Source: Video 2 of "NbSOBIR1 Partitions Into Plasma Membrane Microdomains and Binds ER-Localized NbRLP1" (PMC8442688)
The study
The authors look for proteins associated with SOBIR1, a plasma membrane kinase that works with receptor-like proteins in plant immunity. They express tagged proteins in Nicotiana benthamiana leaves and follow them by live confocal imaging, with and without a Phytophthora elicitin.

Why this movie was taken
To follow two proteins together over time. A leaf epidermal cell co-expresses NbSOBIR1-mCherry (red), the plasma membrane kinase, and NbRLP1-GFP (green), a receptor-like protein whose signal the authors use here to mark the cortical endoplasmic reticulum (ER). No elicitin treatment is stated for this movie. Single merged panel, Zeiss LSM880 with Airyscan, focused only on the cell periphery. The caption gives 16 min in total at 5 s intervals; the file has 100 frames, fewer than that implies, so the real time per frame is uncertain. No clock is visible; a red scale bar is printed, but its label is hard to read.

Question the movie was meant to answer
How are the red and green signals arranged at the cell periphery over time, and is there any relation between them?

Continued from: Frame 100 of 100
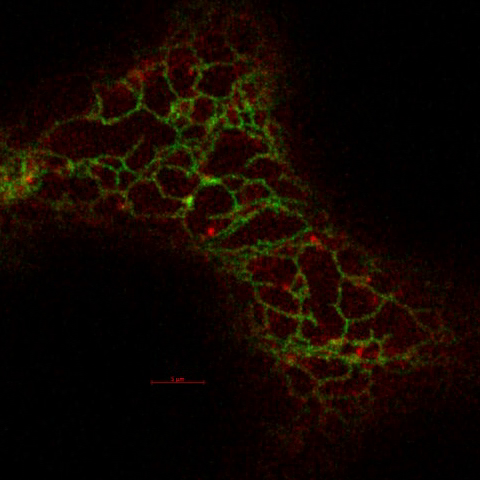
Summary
The epidermal cell's thin cortical cytoplasm holds a tubular ER network, marked by NbRLP1-GFP, beneath a diffuse NbSOBIR1-mCherry layer that is probably mostly plasma membrane. In other plant cells, actin–myosin streaming drives ER remodelling while other parts of the network persist and may be anchored to the plasma membrane (PMC4033215), and both probably apply here.

Open polygons alternated with about five episodes of crowding: around frames 4–13 (peaks near 7 and 11–12), 16–21, 38–44, 64–81 and 86–99. Each displaced the ER without erasing its layout: about two-thirds of the tubules seen before the fourth (frame 63) had one within 0.3 µm after it (83), against a quarter by chance. The layout still drifted, so frame 100 matches frame 1 little better than chance. In the fifth, an upper-lobe cable (91) became a dense mass about 12 µm across (95), which dispersed into network by 99–100. Kinase-positive spots and patches moved throughout, often alongside crowded ER.

At the stated 5 s interval the file lasts about 8 min; if it covers 16 min, each step is about 10 s. Sizes assume the scale bar is 5 µm.

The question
The movie answers this partly. NbRLP1-GFP forms a changing network, whereas NbSOBIR1-mCherry forms a diffuse layer across the meshes plus mobile spots and patches. The layer mostly does not copy ER remodelling (1, 66, 100), though some meshes brighten (91). Spots lie on or beside ER (66, 77), inside meshes clear of it (67, 91, 100), or travel with crowded ER (95–97). The relation is therefore close and recurrent but variable, which suggests shared transport and brief association.

The mCherry channel is about 40–60% brighter along tubules than beside them. Kinase in the ER could explain this, but the rise does not fade as the diffuse layer does, and no such network shows in the companion movie of a cell expressing the kinase alone, so GFP leaking into that channel, or the video's colour encoding, is a strong alternative. In the dense mass, kinase signal changes while GFP stays equally bright (93–97), so leak alone does not account for it. Co-distribution cannot show binding. The companion movie with elicitin shows one different cell, too little for a comparison.

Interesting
1. Dense ER masses form and dissolve within a few frames (91–99). Converging actin tracks, or cytoplasm around a passing organelle, could cause this. The transience is clear, but the cause is uncertain. Fast z-stacks with actin and nuclear markers, then latrunculin B, would separate these.

2. The ER returns to much the same layout after a burst (63, 72, 83), then loses it over tens of frames. A site at the lower lobe's inner margin keeps ER in most frames of every third of the movie, slightly more than chance predicts. This could reflect ER–plasma membrane tethers, or actin tracks, that outlast individual tubules. Confidence is high for the return and moderate to low for any single site. Continuous tracking with VAP27 or SYT1 markers would test it.

3. Discrete kinase spots of about 0.5–0.6 µm pause near ER or lie clear of it (69–86, 91, 98), and larger streaks enter ER tracks (99–100). One spot held an ER node for about ten frames, to frame 80, before a similar one paused about 4 µm away. Similar spots occur in the kinase-only cell, so they do not require tagged NbRLP1. They could be Golgi, endosomes or clusters of these, but plastid autofluorescence could explain the larger ones. Their mobility is likely, their identity unknown. Organelle markers, faster tracking and an untransformed-leaf control would identify them.

